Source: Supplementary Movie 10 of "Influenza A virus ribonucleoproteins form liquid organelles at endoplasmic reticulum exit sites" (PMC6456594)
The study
The authors label influenza A viral ribonucleoproteins (vRNPs, the viral RNA segments with their bound proteins) in cultured cells. They film the cytosolic spots where vRNPs collect, called viral inclusions, and test how these behave when the cell's surroundings are changed.

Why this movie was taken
It belongs to a set in which a solution is added to live cells during imaging. Here the solution is regular growth medium, the control for companion movies with water (hypotonic shock) or 1,6-hexanediol. Human A549 lung epithelial cells were transfected with GFP-tagged viral nucleoprotein (GFP-NP) and co-infected with PR8 virus (MOI 5), then filmed at 16 h post-infection. The single greyscale panel shows GFP-NP, which is incorporated into vRNPs; brighter means more GFP-NP. Live confocal imaging, one frame every 1.44 s, to 9 min 58 s on the printed clock; medium was added at about 1 min 33.5 s. Scale bar 7.5 µm.

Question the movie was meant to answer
What do the GFP-NP spots do over time, before and after regular medium is added?

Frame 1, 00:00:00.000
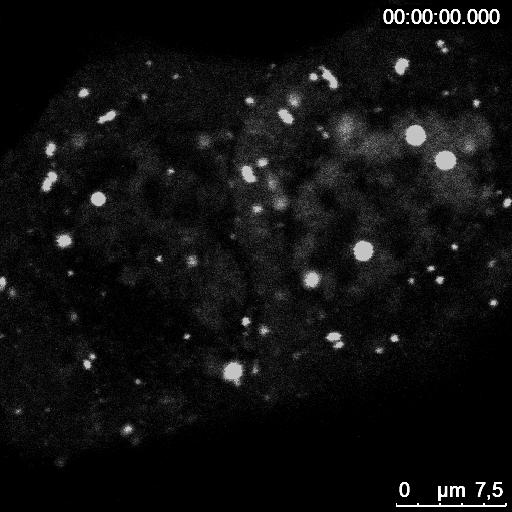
Influenza A copies its eight RNA segments in the host nucleus, wraps each in nucleoprotein (NP) and polymerase, and exports them as vRNPs. In other work, vRNPs in the cytosol bind Rab11 endosomes and collect in inclusions near ER exit sites, without an enclosing membrane, where the eight segments are thought to find one another before budding (PMC10695400). GFP-NP built into vRNPs reports where they gather, although it can also label NP outside them, including in the nucleus.

At 16 h post-infection two adjoining A549 cells, separated by a dark curved seam leading from a notch in their outline, are well into that late stage. GFP-NP is concentrated in roughly a hundred discrete bodies over a dim pool. Because the pool fills both cells, it may still hold much of the NP. In each cell the pool forms a mottled territory with dark holes, probably the nucleus with its nucleoli. The bodies range from specks under half a micrometre to spheres about 1.4 µm wide, and the three largest lie within the nucleus-like territory of one cell. Their roundness suggests surface tension, as in a liquid droplet, but one frame cannot prove it. Elongated and paired bodies may be inclusions touching, fusing, dividing or being pulled along a track. Blurred spots probably lie outside the focal plane.

Adding medium tests whether fluid addition itself disturbs the inclusions. If it does not, changes after water or 1,6-hexanediol can be attributed to osmotic dilution or to disruption of weak interactions. The minute and a half beforehand provides the baseline.

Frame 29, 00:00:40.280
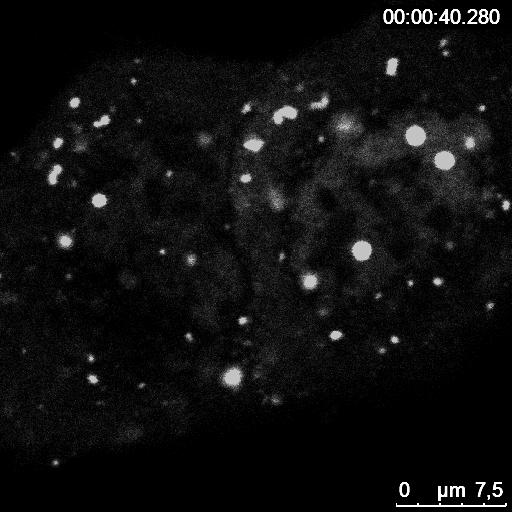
Before any fluid is added, the smaller inclusions already meet, deform and part, so the viral compartment is dynamic at rest. Two bodies that were a micrometre apart touched by about 13 s and have stayed a two-lobed unit since, which shows docking or slow, incomplete fusion rather than rapid rounding. Nearby, a large inclusion and a smaller partner seemed to join at 7 s and were separate again by 10 s. Nearer the lower edge, a small body vanished against a larger one by 6 s, but a partner reappeared, first as a haze and then sharply beside it at 16 s. It touched again at 19 s, showed on the opposite side at 22-25 s and was gone by 27 s. That looks like repeated docking by a partner moving in and out of focus, so the single body now visible is not evidence of fusion. A hooked inclusion thinned and stretched, then shortened.

These bodies moved up to about 2 µm, often while elongated, suggesting pulling by motors or moving membranes; Rab11 vesicles are plausible carriers. The largest spheres barely moved and kept their size, about 1.4 µm. Their position in the nucleus-like territory suggests they belong to another compartment, beyond the reach of cytoplasmic transport.

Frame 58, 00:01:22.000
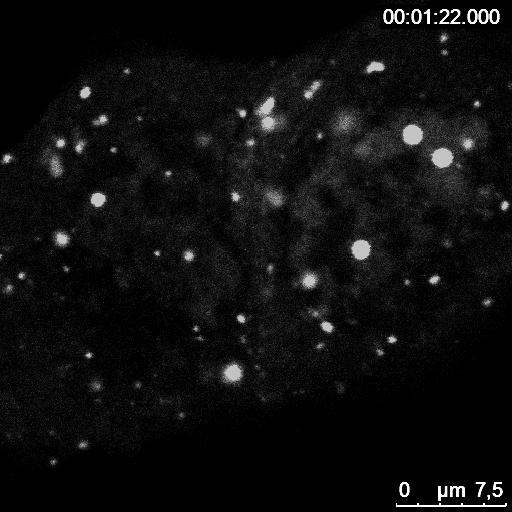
With medium still about 11 s away, the inclusions remain mobile, and one shows a directed run that ends in contact. The two-lobed inclusion was still clearly notched at 59 s and drew into a more compact bean by 62 s. It then ran about 2 µm in 3 s to lie against a stretched neighbour, which itself shifted by only about 1 µm, and the two were joined into a bent unit by 66-68 s. A run at roughly 0.7 µm/s is fast for free diffusion of so large a body and fits motor pulling; in other live imaging, mostly confined Rab11 endosomes make occasional fast, processive movements (PMC10695400). At 82 s the joined unit still shows two lobes, so roughly 14 s of contact has not rounded it. Either fusion is slow or something holds the parts separate, perhaps Rab11 membranes within the inclusions; simple tethering without mixing would look similar.

The hooked inclusion again cycled through a thin, compact and then beaded shape, and a nearby rod turned and lengthened as it moved. This reversible stretching fits intermittent pulling on deformable material. In the other cell, a rod blurred at about 50 s, was sharp again by about 60 s and blurred once more by 82 s, so it most likely moved through the focal plane rather than dividing or dissolving.

The largest spheres stayed round and constant in size, completing a stable baseline for them.

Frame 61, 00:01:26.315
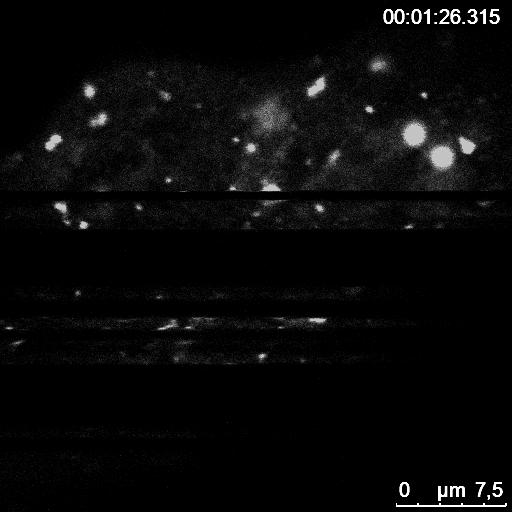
The inclusions have not visibly dissolved or reorganised; the cell is moving relative to the focal plane, probably as the dish is handled about 7 s before the stated addition. By 84.9 s the joined two-lobed unit and the large lower inclusion had blurred, while a hazy central body sharpened into a bright inclusion. So many changing at once, in opposite senses, means a different depth is being sampled. This supports the earlier reading that hazy spots are inclusions above or below the plane, and shows that vRNP condensates are spread through the depth of the cell.

At 86.3 s the scan itself is interrupted, leaving dark bands and smeared fragments. Inclusions and dilute GFP-NP vanish together there, whereas dissolving inclusions should have brightened the dilute pool. In the part scanned before the interruption, the two large neighbouring spheres remain round and essentially in place, with softer edges that fit defocus rather than growth. Fusion or fission cannot be judged across this gap.

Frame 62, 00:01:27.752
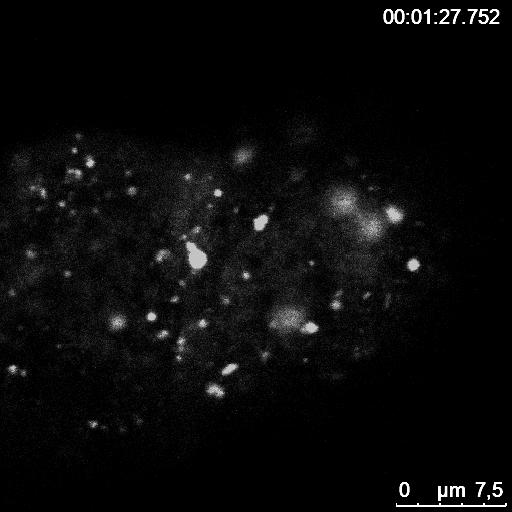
The inclusions have come through the disturbance with their arrangement intact; the whole cell has shifted about 6-7 µm sideways and in depth, still some 6 s before the stated addition. The two large spheres, the irregular inclusion beside them and the bright central inclusion all moved by nearly the same vector and kept their relative positions. Transport along tracks would scatter them individually, so dish handling is the likely cause.

The paired spheres are now hazy while their irregular neighbour stays sharp. Dissolution would have to be selective, and the dilute GFP-NP pool around them has not brightened, so they have probably just left the focal plane. Other inclusions sharpened at the same time, including a formerly dim elongated body that now appears compact and bright, and many small specks are in view. The smaller inclusions thus occupy several depths, and their apparent size and number cannot be compared directly with the baseline.

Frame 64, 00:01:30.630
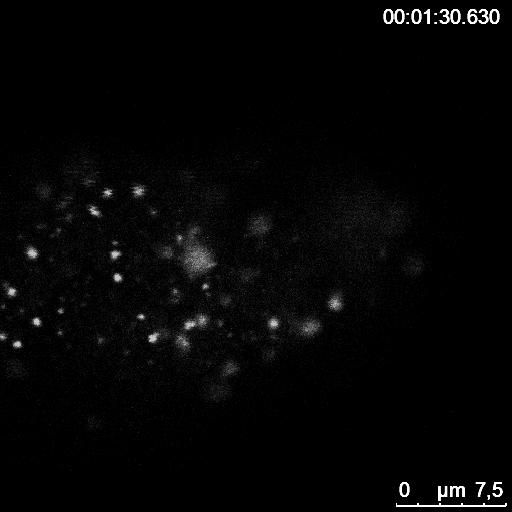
The GFP-NP inclusions appear to persist while the cell continues to shift in depth, about 3 s before the stated addition. The sideways jump has largely stopped: the bright central inclusion and those along the near edge hold their places as they blur. The hazy paired spheres and the large hazy body near that edge fade first, by 89.2 s, when the central inclusion is still bright; by 90.6 s it too is a broad haze. One edge inclusion sharpens and then softens, while compact specks come into view deeper in the cell body. This staggered order fits sampling successive depths better than dissolution, especially as the dilute pool dims too.

The section through the cell is also shrinking from its tip, so the focus may be approaching the upper surface of a domed cell. There, small inclusions predominate, whereas the largest spheres share another level. That is compatible with deeper cytoplasm or the nucleus, but does not distinguish them.

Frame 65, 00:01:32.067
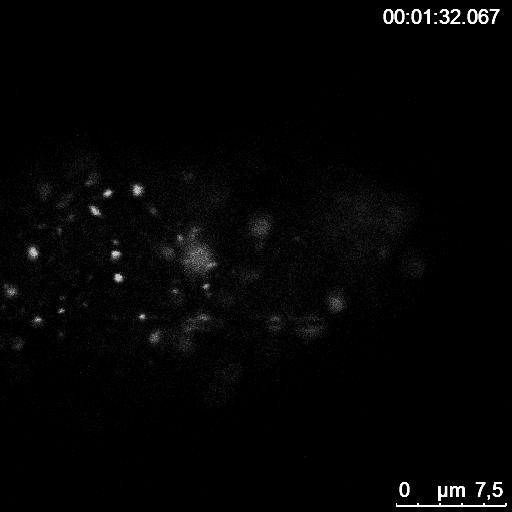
The inclusions are stable where the cell holds still, and those nearer its lower edge are probably being carried out of focus by another abrupt jolt, not dissolving. In the upper part of the section, compact inclusions and the hazy central body keep their positions and sharpness to within a fraction of a micrometre, so the earlier depth drift has nearly paused there. Below one level across the cell, several inclusions soften together, including the neighbouring pair and the two along the near edge, while a speck right at that boundary stays sharp.

A chemical effect would not be expected to follow a straight line across the cytoplasm. If the confocal scans downward, as is usual, the boundary marks a jolt partway through the scan, close to the stated addition and possibly caused by it. The dilute GFP-NP pool does not brighten around the fading bodies, again arguing against release of NP. Their split, hollow-looking outlines probably reflect this interrupted scan, not hollow or dividing inclusions.

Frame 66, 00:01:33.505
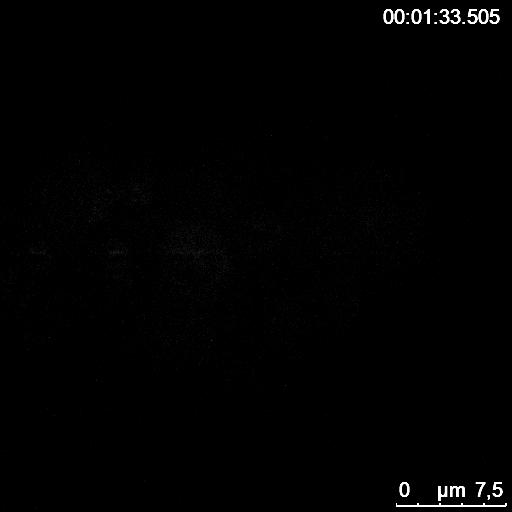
The GFP-NP inclusions have most likely not dissolved: at the stated moment of medium addition, the cell has been pushed almost entirely out of the focal plane. Nearly all the signal is lost within one 1.44 s frame, from inclusions and dilute pool alike. Dissolution would move GFP-NP into the cytosol and brighten it, whereas here the whole cell dims. Regular medium also brings no obvious osmotic or chemical trigger for such a fast loss.

The faint remaining light supports this. Broad halos lie over the upper inclusions and the central body at their previous positions. Along one narrow band of the scan, two compact inclusions and the central body briefly brighten together, within a fraction of a micrometre of where they were. That suggests a momentary swing back toward focus while the bodies stayed in place.

The jolt is therefore probably mechanical, from fluid delivery. Size, shape, fusion and any response to medium cannot be judged until focus returns.

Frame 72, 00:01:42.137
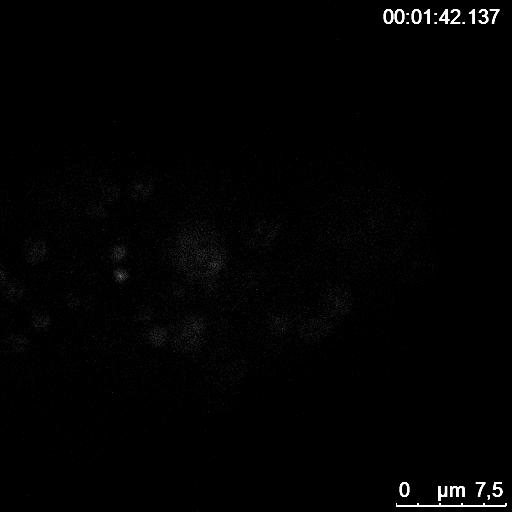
The GFP-NP inclusions have survived the first 8.6 s after the stated medium addition. As the cell partly returns toward the focal plane, discrete bodies reappear where their last traces were seen. The central body is back in place, and one of a compact pair beside it, about 1.6 µm apart, lies where an inclusion flashed during the jolt. Further inclusions are again visible along the near edge.

Dissolution followed by reassembly would have to rebuild this layout within seconds, so persistence through a focus shift is much more likely. GFP-NP also remains concentrated in the bodies, with no bright dilute pool to suggest release.

The whole cell is still very dim, so focus is only partly restored. The compact pair is the sharpest, while the central body spreads over about 4 µm, probably from defocus rather than swelling or fusion. Subtle effects of medium on inclusion size, shape or mobility cannot yet be judged.

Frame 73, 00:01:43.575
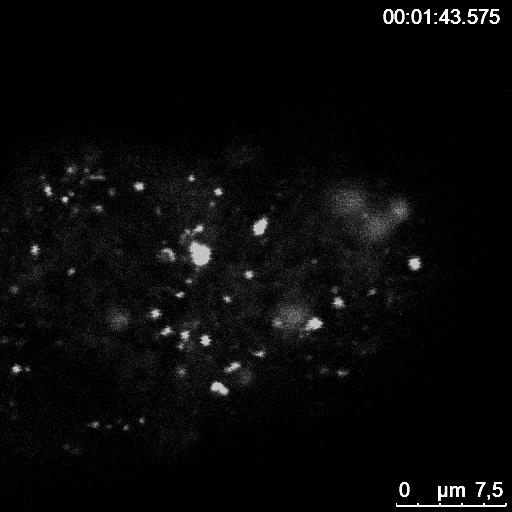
The GFP-NP inclusions are intact 10 s after the stated addition of medium. As the cell swings back into focus within one 1.44 s frame, compact bodies resolve across the cytoplasm, from specks of about 0.3-0.5 µm upward, over a dilute pool that stays dim. The central inclusion, the elongated one beyond it and others toward the near edge sharpen within about half a micrometre of their earlier hazes. Refocusing explains this much better than vRNPs condensing anew at the same sites in a second.

The central body is now about 1.5 µm across, confirming that its 4 µm haze was defocus, not swelling or fusion. The compact pair that was sharpest before is no longer evident, while other large bodies toward the tip remain hazy, so this section lies at a different depth. Irregular and two-lobed inclusions persist too, so fluid delivery has not forced them all into spheres. Whether they keep their baseline mobility needs several steady frames.

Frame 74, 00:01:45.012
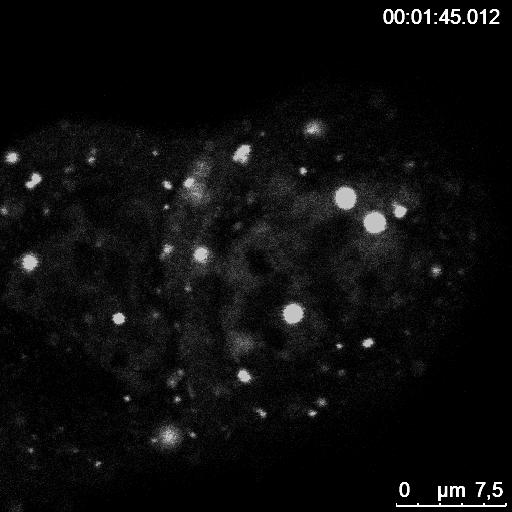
The largest GFP-NP spheres have come through the medium addition whole and round, about 11.5 s after the stated moment. The neighbouring pair and the sphere nearer the lower edge sharpen where hazes lay 1.44 s earlier, and the irregular inclusion still sits beside the pair. At about 1.4-1.5 µm across, with the pair 2.6 µm apart as before, they match their baseline size and arrangement, so there is no sign of swelling, shrinkage or merging. Their return confirms that they had only left the focal plane.

The dilute pool looks brighter and the cell section is wider, which fits a return to a fuller level of the cell rather than released GFP-NP. The spheres show the maximum displayed brightness, as before, so a modest loss from them could not be seen by intensity alone. The central body is now a rounder profile about 1 µm wide, probably a different slice, not rapid contraction.

All three spheres lie in the mottled territory with dark, nucleolus-like holes, and small inclusions are sparse around them and commoner toward the cell edges. This strengthens the idea that the spheres are nuclear GFP-NP bodies rather than cytosolic vRNP inclusions, although no nuclear marker is present.

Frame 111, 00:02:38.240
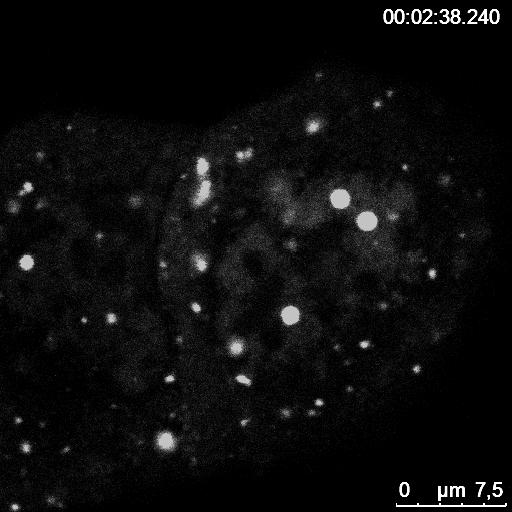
Inclusion dynamics have resumed at baseline-like pace, and regular medium has neither dissolved nor visibly coarsened the inclusions 65 s after the stated addition. Once focus is steady at 1:48, the small inclusions as well as the spheres prove to have kept their layout. About three quarters of the bodies seen at 1:22 have a counterpart within about 0.5 µm, no fewer than over a similar undisturbed 26 s.

Small GFP-NP bodies keep shifting by about a micrometre or more. A chain of elongated bodies near the upper edge occupies, relative to the spheres, the place of the unit that joined before the addition, so it is probably the same one. It is joined at 1:53.6, loosens by about 2:13 as its upper part blurs, reconnects through a smaller bead by 2:21 and is now two aligned, unrounded bodies. About 45 s of repeated contact without stable coalescence strengthens the case for tethering, membrane barriers or motor pulling opposing fusion. Nearby, small bodies form a two-lobed unit that bends and later fades, possibly leaving focus.

The three large spheres stay round, about 1.3-1.4 µm wide, and shift by at most half a micrometre. The neighbouring two remain roughly 2.4 µm apart without merging, consistent with confinement in the nucleus-like territory. The dark seam between the two cells is again sharp, and the chain lies just inside it.

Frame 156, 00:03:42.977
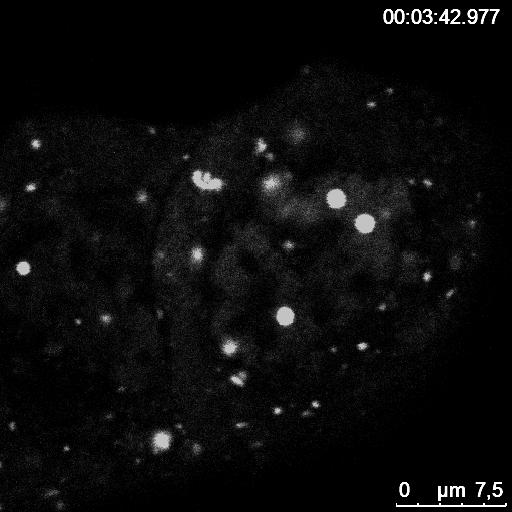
The inclusions keep remodelling at their baseline style and pace a little over two minutes after the stated addition, with no general dissolution or coarsening, as expected for regular medium. The pair near the upper edge is a joined chain by 2:50, lies as two bodies about 2.3 µm apart at 3:00, and is joined again by 3:10. It stays a single unit in later views, then bends into a compact, notched cluster by 3:43. Some 33 s of apparent union has still not produced a sphere, which favours several tethered or membrane-bound domains over a freely coalescing droplet, although pulling by motors could also keep it distorted.

The three large spheres remain round and about 1.4 µm wide, and the neighbouring two have not merged. Most of their small shift is shared with other inclusions, so it is cell drift; their own mobility is even lower than I estimated.

Elsewhere, one hazy body brightens as another fades, probably movement through the focal plane rather than growth and dissolution.

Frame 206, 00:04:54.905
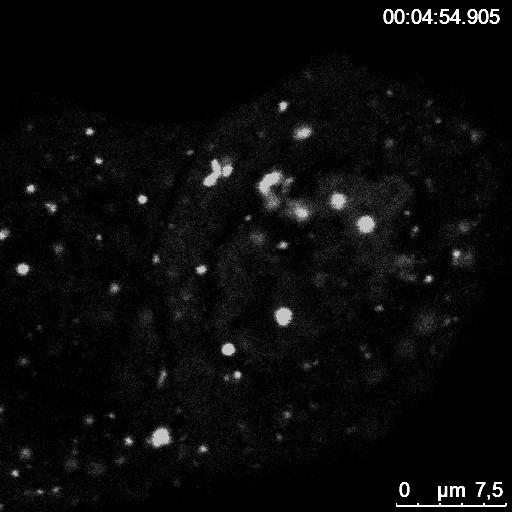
The inclusions keep their baseline behaviour more than three minutes after medium was added, and the cluster near the upper edge shows most clearly that contact between them is reversible. It loosens from a compact, notched body into a bent chain by 4:07 and is strung out with gaps by 4:19. It gathers into three lobes by 4:30, then opens into an arch and finally a forked body with a nearly separate lobe. Over 70 s it never rounds up, so the union in my last note was not lasting fusion. Tethered domains pulled by motors or moving membranes, plausibly Rab11 vesicles, would explain this, although tumbling through the focal plane could exaggerate the gaps.

Between the cluster and the spheres, a long-standing haze resolves at about 3:57 into a curved inclusion and a smaller companion. They fade again by 4:40 and return at about 4:45. When they sharpen, all three spheres narrow together, from about 1.3 to 1.0-1.2 µm, and they widen again when the curved body fades. Such reciprocal, reversible changes mean small depth steps, not assembly of a new inclusion at the expense of the spheres. It also puts the curved body at a different level from the spheres. The spheres otherwise stay within about 0.2 µm of their places.

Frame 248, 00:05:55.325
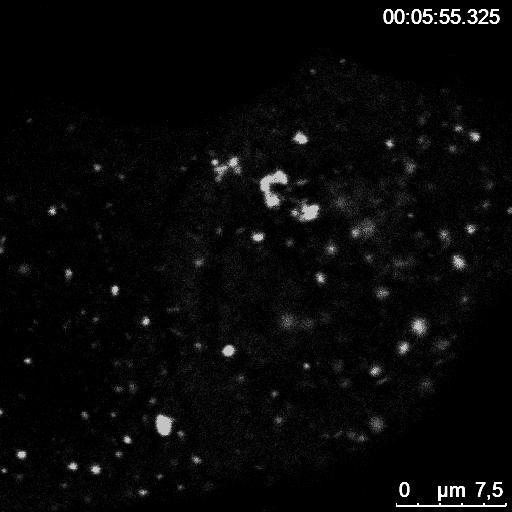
The vRNP inclusions keep their baseline behaviour more than four minutes after medium addition; the abrupt loss of the three large spheres is a change of depth, not dissolution. All three narrow slowly from about 5:00, one of the neighbouring pair most, as in a gradual drift. Then within about 3 s, between 5:52 and 5:55, all three drop to faint hazes. In the same step the smaller inclusion beside the pair and many bodies toward the free edge sharpen, and the dilute GFP-NP patch around the pair fades rather than brightens. Small inclusions now lie over the spheres' former territory, as cytoplasm covering a nucleus would show, though this remains unproven.

The forked cluster stretches into a chain, separates by 5:15-5:25, regathers at 5:35, then loosens into a beaded cross. Its smaller final size may partly reflect the new depth. The larger curved inclusion next to it instead holds a C-shape about 2.4 µm long, its lower lobe sharpening. Without surface tension rounding it, this is probably inclusions tethered together or draped along membrane.

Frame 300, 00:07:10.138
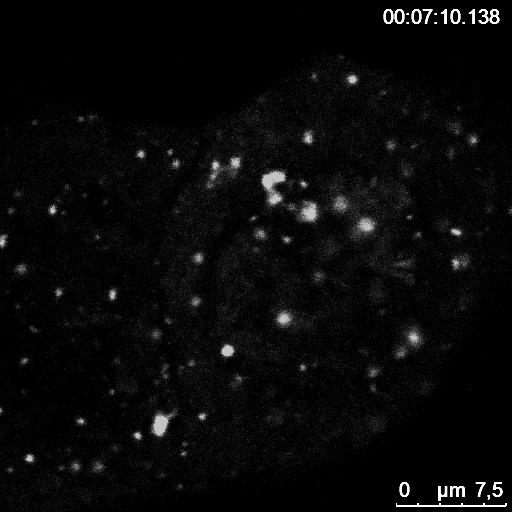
The three large spheres were never lost: as the cell drifts slowly back in depth, they re-emerge within about 0.2 µm of their former places, more than five minutes after medium was added. The lower one brightens first, from about 6:45, and the neighbouring pair follows by 7:10, still soft-edged and about 2.2 µm apart. Small inclusions between them fade over the same period, so these probably lie at another level, compatible with cytoplasm covering a nucleus. Fresh condensation would not so neatly restore the old layout.

The cluster near the upper edge still remodels without rounding. It is compact at 6:08, three-lobed by 6:33, dim at 6:45 and now two bodies about 1.4 µm apart with a faint tail. The C-shaped inclusion held its form until about 6:57; its upper arm is now thicker and its lower lobe joined by a narrower neck, which may be slow deformation or a different slice. Regular medium has caused no general dissolution or coarsening.

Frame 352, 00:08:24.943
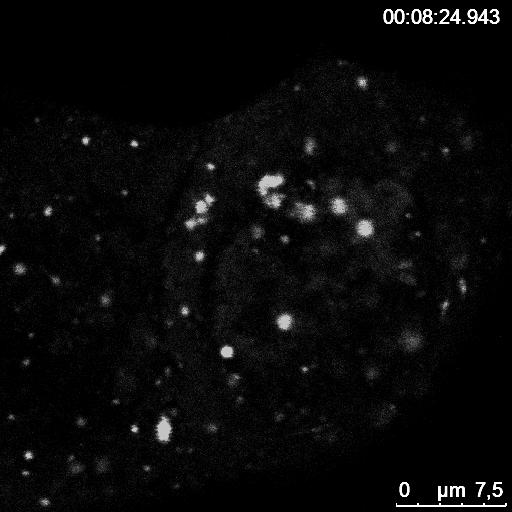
The upper-edge cluster is both travelling and remodelling, while the large spheres stay put, more than six minutes after medium was added. By 7:23 its bodies are loosely scattered specks; by 7:47 they form a tight, lobed unit, which opens again into a branched, three- to four-lobed cluster. Over the interval it shifts roughly 3 µm alongside the dark seam and leaves a speck behind. Other inclusions hold their places, so this is not cell drift. Keeping company while rearranging suggests linked vRNP domains carried by motors or moving membranes, although some lobes may only enter and leave focus.

The C-shaped inclusion flexes slightly but never closes into a sphere, so whatever opposes its rounding persists.

The three spheres sharpen further within about 0.2 µm of their places, the pair still about 2.3 µm apart, while the irregular inclusion beside them dims and a peripheral body blurs. This fits the continuing slow depth drift, not growth or dissolution. Regular medium still produces no general dissolution or coarsening.

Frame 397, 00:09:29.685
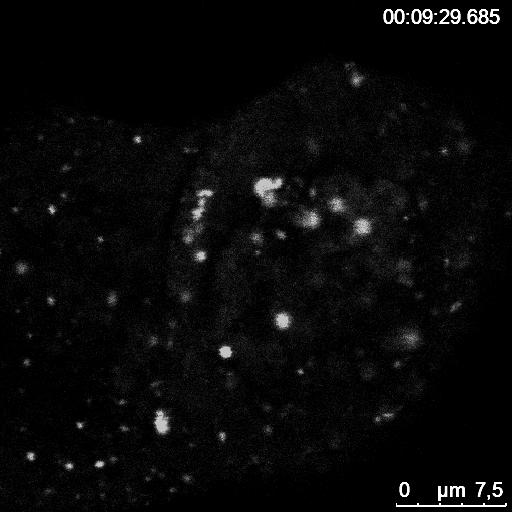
Nearly eight minutes after medium was added, the small vRNP inclusions are still being reshaped, with no general dissolution or coarsening. The cluster beside the dark seam has ended its 3 µm run and now mostly changes shape in place. Its lobes draw into an elongated loop by 8:35, open into an arch with a separate lower body by 8:46, then string out into a kinked, beaded chain about 3 µm long, still distinguishable at 9:30. A travelling phase followed by stretching fits intermittent pulling on linked domains, probably by motors or moving membranes.

The C-shaped inclusion changes more than before. From about 8:58 its bend thickens, and its gap looks partly filled as its lower lobe dims. This may be slow, partial compaction, so its resistance to rounding may not be absolute, but a tilt or different slice could look alike.

The three large spheres show little motion of their own. The lower of the pair edges about 0.3 µm toward its partner between about 8:50 and 9:12, narrowing their separation to about 2.1 µm, and it is 2.3 µm at 9:30; they do not touch. The upper one softens meanwhile, more likely a focus change than shrinkage.

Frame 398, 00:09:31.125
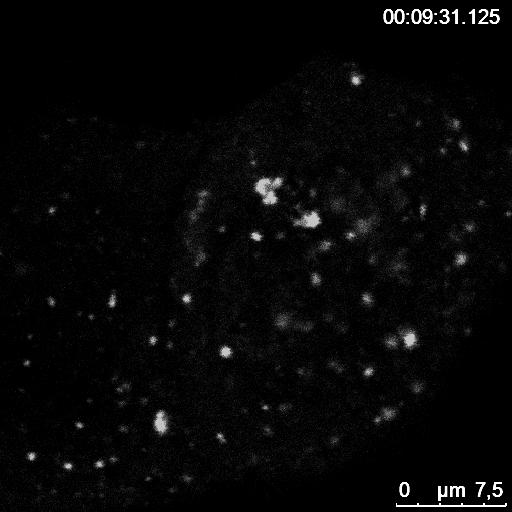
The vRNP inclusions have not dissolved or re-formed; the cell has stepped in depth within one 1.44 s frame, repeating in a single jump the shift seen near 5:50. The three large spheres fade together to hazes at their old positions, while the irregular inclusion beside the pair and the body near the free edge sharpen where they were. Motors or condensation could not produce such opposite, cell-wide changes so quickly, so a mechanical or focusing step is likely.

Several small inclusions appear again over the spheres' territory. Finding the same layering twice supports cytoplasm lying over another compartment, possibly the nucleus, without proving it. The chain beside the dark seam also blurs, so its dimming is not disassembly.

The C-shaped inclusion now shows a distinct lower lobe and an open gap. The partial compaction I suggested last time was therefore probably a different slice, and its resistance to rounding still stands.

